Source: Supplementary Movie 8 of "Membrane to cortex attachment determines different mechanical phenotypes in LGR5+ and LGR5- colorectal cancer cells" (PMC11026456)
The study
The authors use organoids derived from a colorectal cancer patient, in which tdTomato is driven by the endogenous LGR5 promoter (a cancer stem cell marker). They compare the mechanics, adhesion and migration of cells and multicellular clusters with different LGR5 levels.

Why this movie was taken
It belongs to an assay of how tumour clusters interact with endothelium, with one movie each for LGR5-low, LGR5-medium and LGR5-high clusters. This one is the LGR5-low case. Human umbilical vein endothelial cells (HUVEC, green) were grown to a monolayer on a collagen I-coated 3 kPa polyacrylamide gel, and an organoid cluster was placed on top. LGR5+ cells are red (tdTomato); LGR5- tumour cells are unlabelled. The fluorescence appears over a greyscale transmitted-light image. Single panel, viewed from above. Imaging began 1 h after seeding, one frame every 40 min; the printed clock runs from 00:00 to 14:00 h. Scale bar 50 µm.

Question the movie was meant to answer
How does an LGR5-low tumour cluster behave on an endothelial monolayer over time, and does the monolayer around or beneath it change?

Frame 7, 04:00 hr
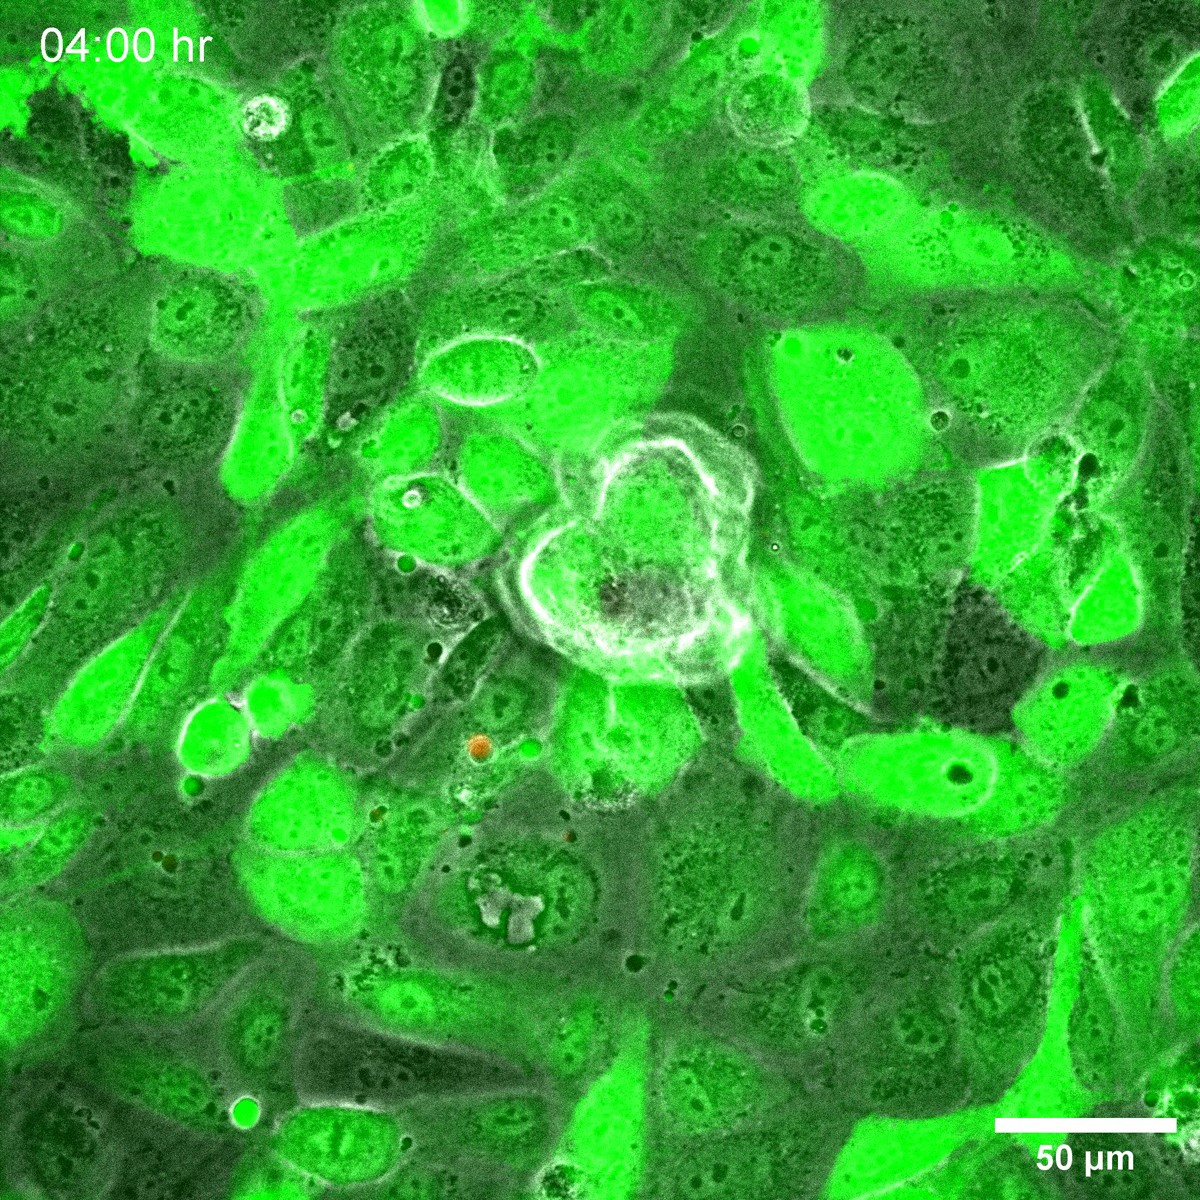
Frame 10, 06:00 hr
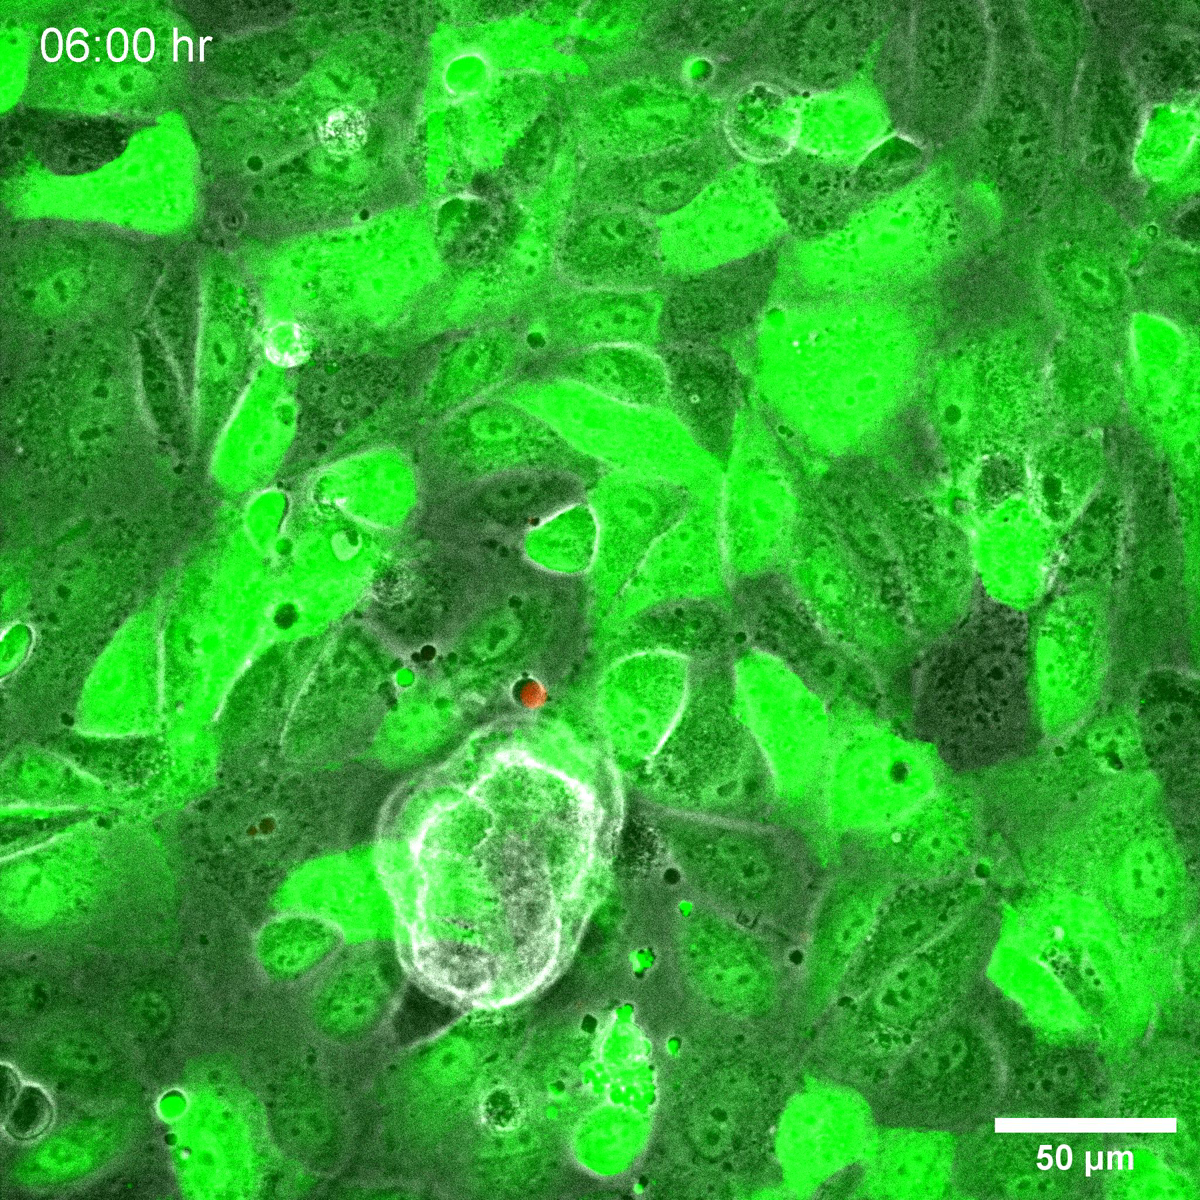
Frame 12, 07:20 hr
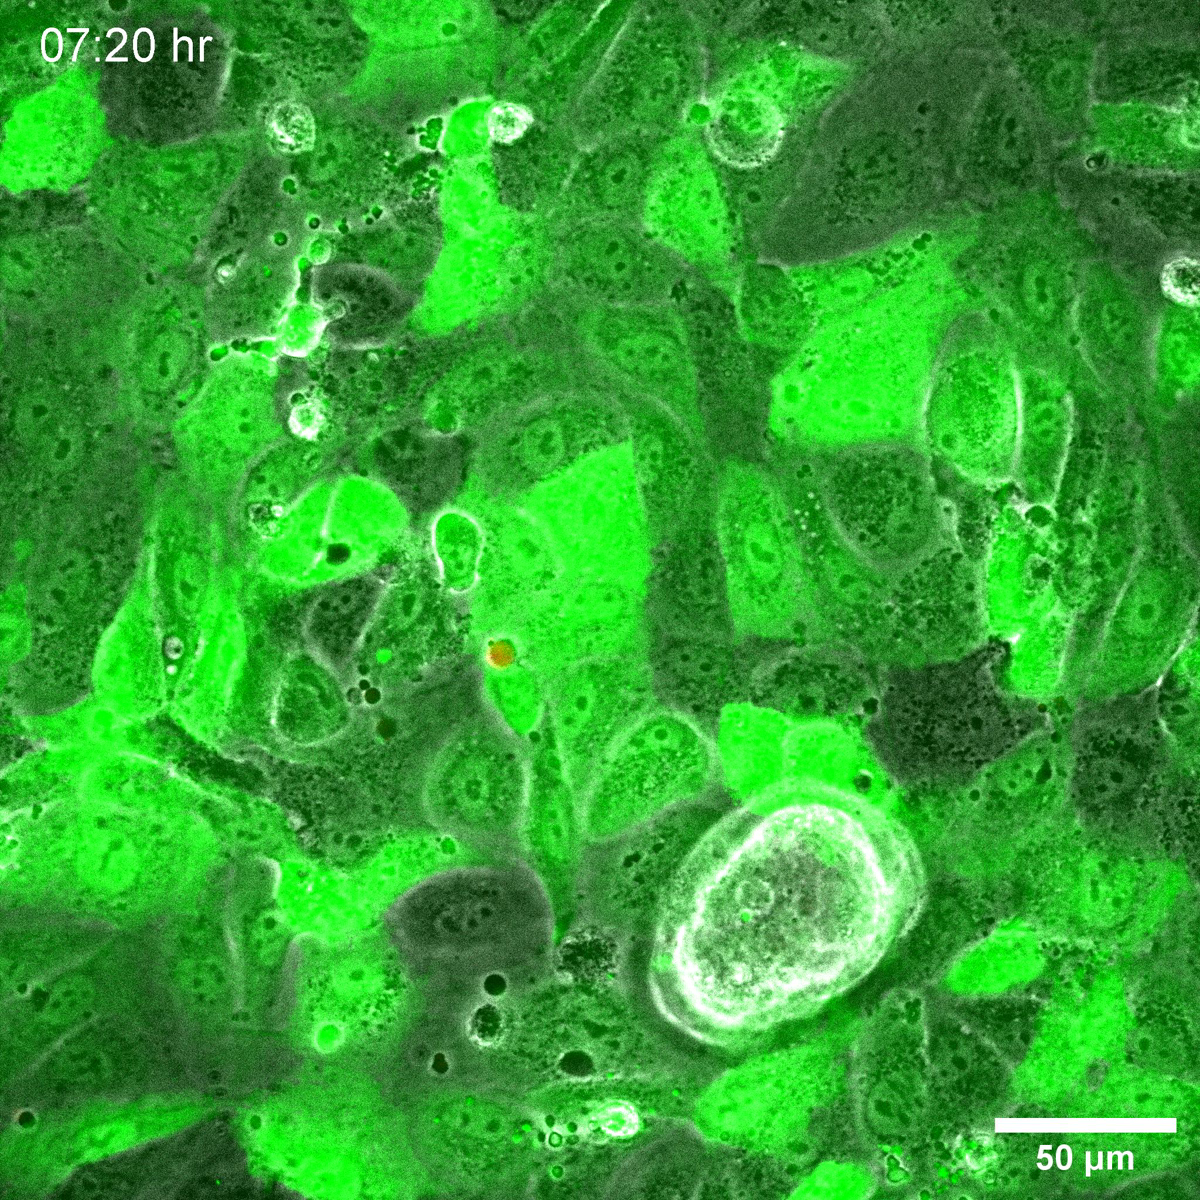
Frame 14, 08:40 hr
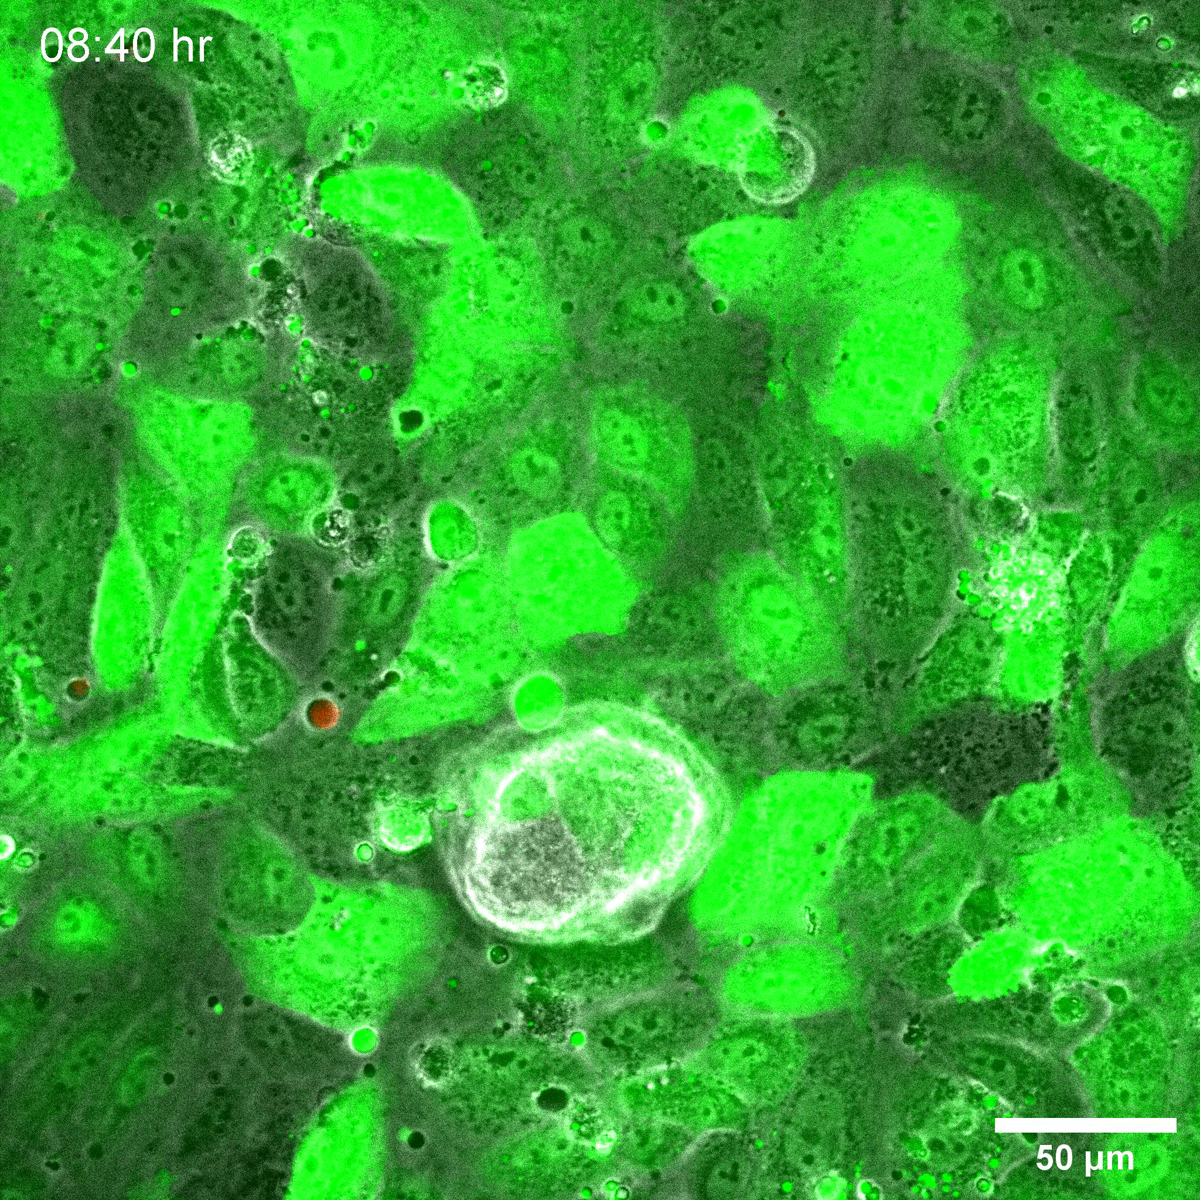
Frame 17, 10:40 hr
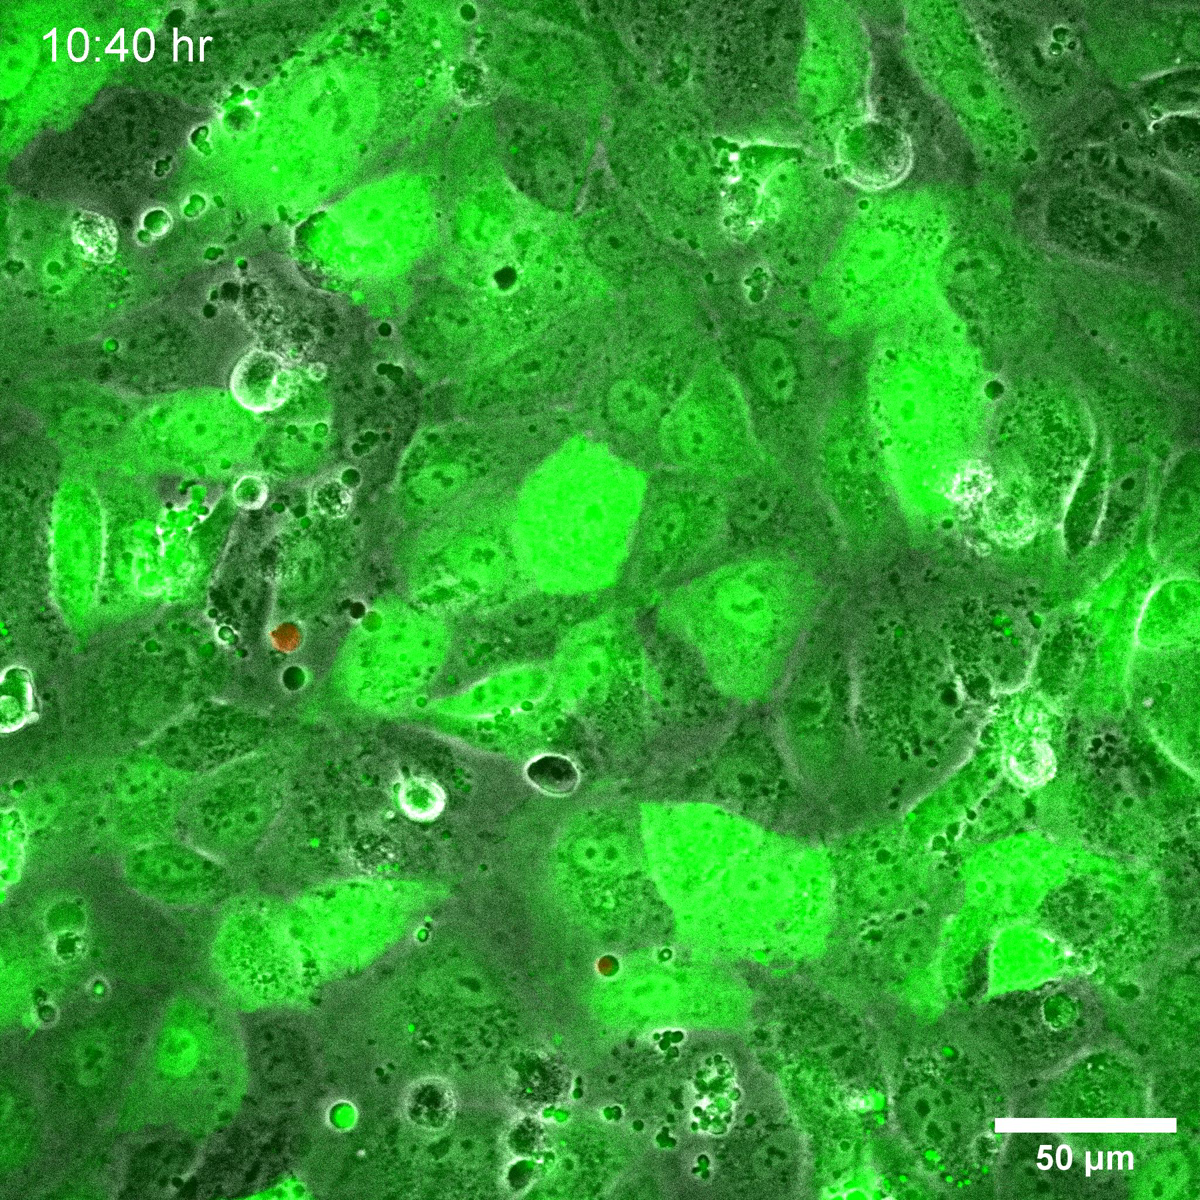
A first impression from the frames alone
Abrupt switch from slow, crawling-like travel to repeated jumps in changing directions, then loss of the cluster. Seen: up to frame 9 the cluster shifts by no more than about 16 µm per 40 min. It then jumps about 95, 80 and 67 µm, with smaller steps between, and is gone at frame 15. The jumps point in different directions and one partly reverses another. Inference: the cluster alternates between holding and releasing, which is not simple drift in a steady flow. Early flattening did not mature into firm adhesion. Possible causes are loss of tumour-endothelial contacts, tumour cells clustering adhesion on their own cohesion, or handling or convection pulses acting on a weakly bound mass.

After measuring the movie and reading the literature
Loosely held tumour cluster hops, then is lost
In one movie, a tumour cluster with few stem-like cells crept slowly on a blood-vessel cell layer for about five hours, then shifted by roughly its own width three times in different directions before vanishing from view; the paper already reports that such clusters detach and float away.

The cause of the jumps cannot be tested here: there are no z-stacks, traction maps, inert beads or frames faster than 40 min, and there is one LGR5-low cluster on endothelium.

The motion itself is real. Corrected for movement of the endothelial layer, this cluster's steps are about 4-11 µm per 40 min up to frame 9, apart from one of 22 µm inflated by an outline error. It then moves 87, 85, 13, 17 and 65 µm and is gone at frame 15. The layer itself shifts only 1.5-2.5 µm in the jump intervals, so this is not stage drift. Area stays within 11% of frame 9, so it is probably one object, though its interior looks different from frame 11. Neither of the two other endothelial clusters jumps or leaves (0 of 2; maxima 20 and 10 µm).

The plainest reading is that this cluster's attachment was weak and failed, and that it was then moved passively. The jumps are 7-10 times its own earlier pace and faster than any LGR5-low mean speed plotted on collagen (Fig. 3e), although that compares single steps with averages on another surface. The layer at the vacated site looks continuous.

What pushed it is open. Loose debris rearranges somewhat more at the first two jumps, which hints at a disturbance of the dish. But it does not at the third jump, and it rearranges as much in the last interval with no cluster there. A red tracer is more mobile in the same window, yet barely moves during the second jump and never follows the cluster's direction. One uniform flow is therefore unlikely. The first reader's alternation of holding and releasing fits the pauses; resettling of a loose body fits them too. 'Early flattening' is not established.

The source paper already reports the central event, citing this movie: some clusters 'detached and floated away'. Fig. 4b shows this cluster displaced at 8 h and gone at 12 h. Fig. 4c links detachment to low LGR5 reporter, and Supplementary Fig. 2g finds no effect of cluster area. I did not find the hop-by-hop path there or in the searches. The nearest other paper opened, PMC12110144, images spheroids on mesothelium at the start and 24 h later. One path with an unknown driving force is an ordinary view of weak adhesion failing, and I score it low.

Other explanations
(a) What drives the loose cluster (part of the best reading): handling, convection or stage acceleration. Mixed evidence. Loose dark bodies with no match within 12 µm: 0.46-0.54 at jumps 1 and 2, against roughly 0.2-0.5 in most other intervals, but 0.31-0.44 at jump 3 and 0.44-0.61 in interval 21 when no cluster is present (four settings; control rose from 0.25 to 0.45 when half the bodies were displaced 20 µm). A disturbance at jumps 1-2 is suggested, not shown. One red tracer moved 22, 6, 10, 28, 35, 25 µm in frames 9-15 (before: 5-15; after: 3-7), but only 6 µm during the 83 µm jump, most when the cluster moved less, and never in the cluster's direction: against one uniform flow. (b) Active stick-slip, hold-load-release: about 12%; fits pauses and changing directions, untestable at 40 min. (c) Fast active crawling: about 5%; speed against. (d) Stage shift or splice: excluded by a check. (e) A second cluster entering by frame 11: about 8%; similar area against, changed interior for. (f) Expulsion by contractile HUVEC: about 5%; elongated HUVEC flank it at frames 7-9, but monolayer motion does not peak at the jumps.

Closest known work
PMC11026456 (source, opened): same movie, same detachment, weak adhesion scored over at least 31 clusters per group; what is left is only the hop-by-hop path of one cluster. PMC12110144 (opened, keyword passages): spheroids on a mesothelial monolayer imaged at the start and 24 h later; same geometry, no trajectories in those passages. PMC13115945 (abstract opening only): single B16 melanoma cells roll and arrest on endothelium under imposed shear; not clusters, not static. PMC4081460 (abstract opening only): ovarian cancer spheroid adhesion to mesothelium. Searches for running or stick-slip aggregates found no matching open paper.

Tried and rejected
Whole-frame and windowed phase correlation are unreliable here; replaced by template matching. Dense-granule nearest neighbours only measure chance spacing; not a null. The first loose-body test masked the old and new cluster positions unequally, which by itself raises the value at jumps; redone with equal masks and a positive control, where the rise at jumps 1-2 shrank. Other-movie segmentation in a check stopped before printing; redone. 'Early flattening' not established: area rises mainly at frames 2-3, partly an outline error, then is flat; the two staying clusters grew about 30% and 54% over 14 h; no z data.

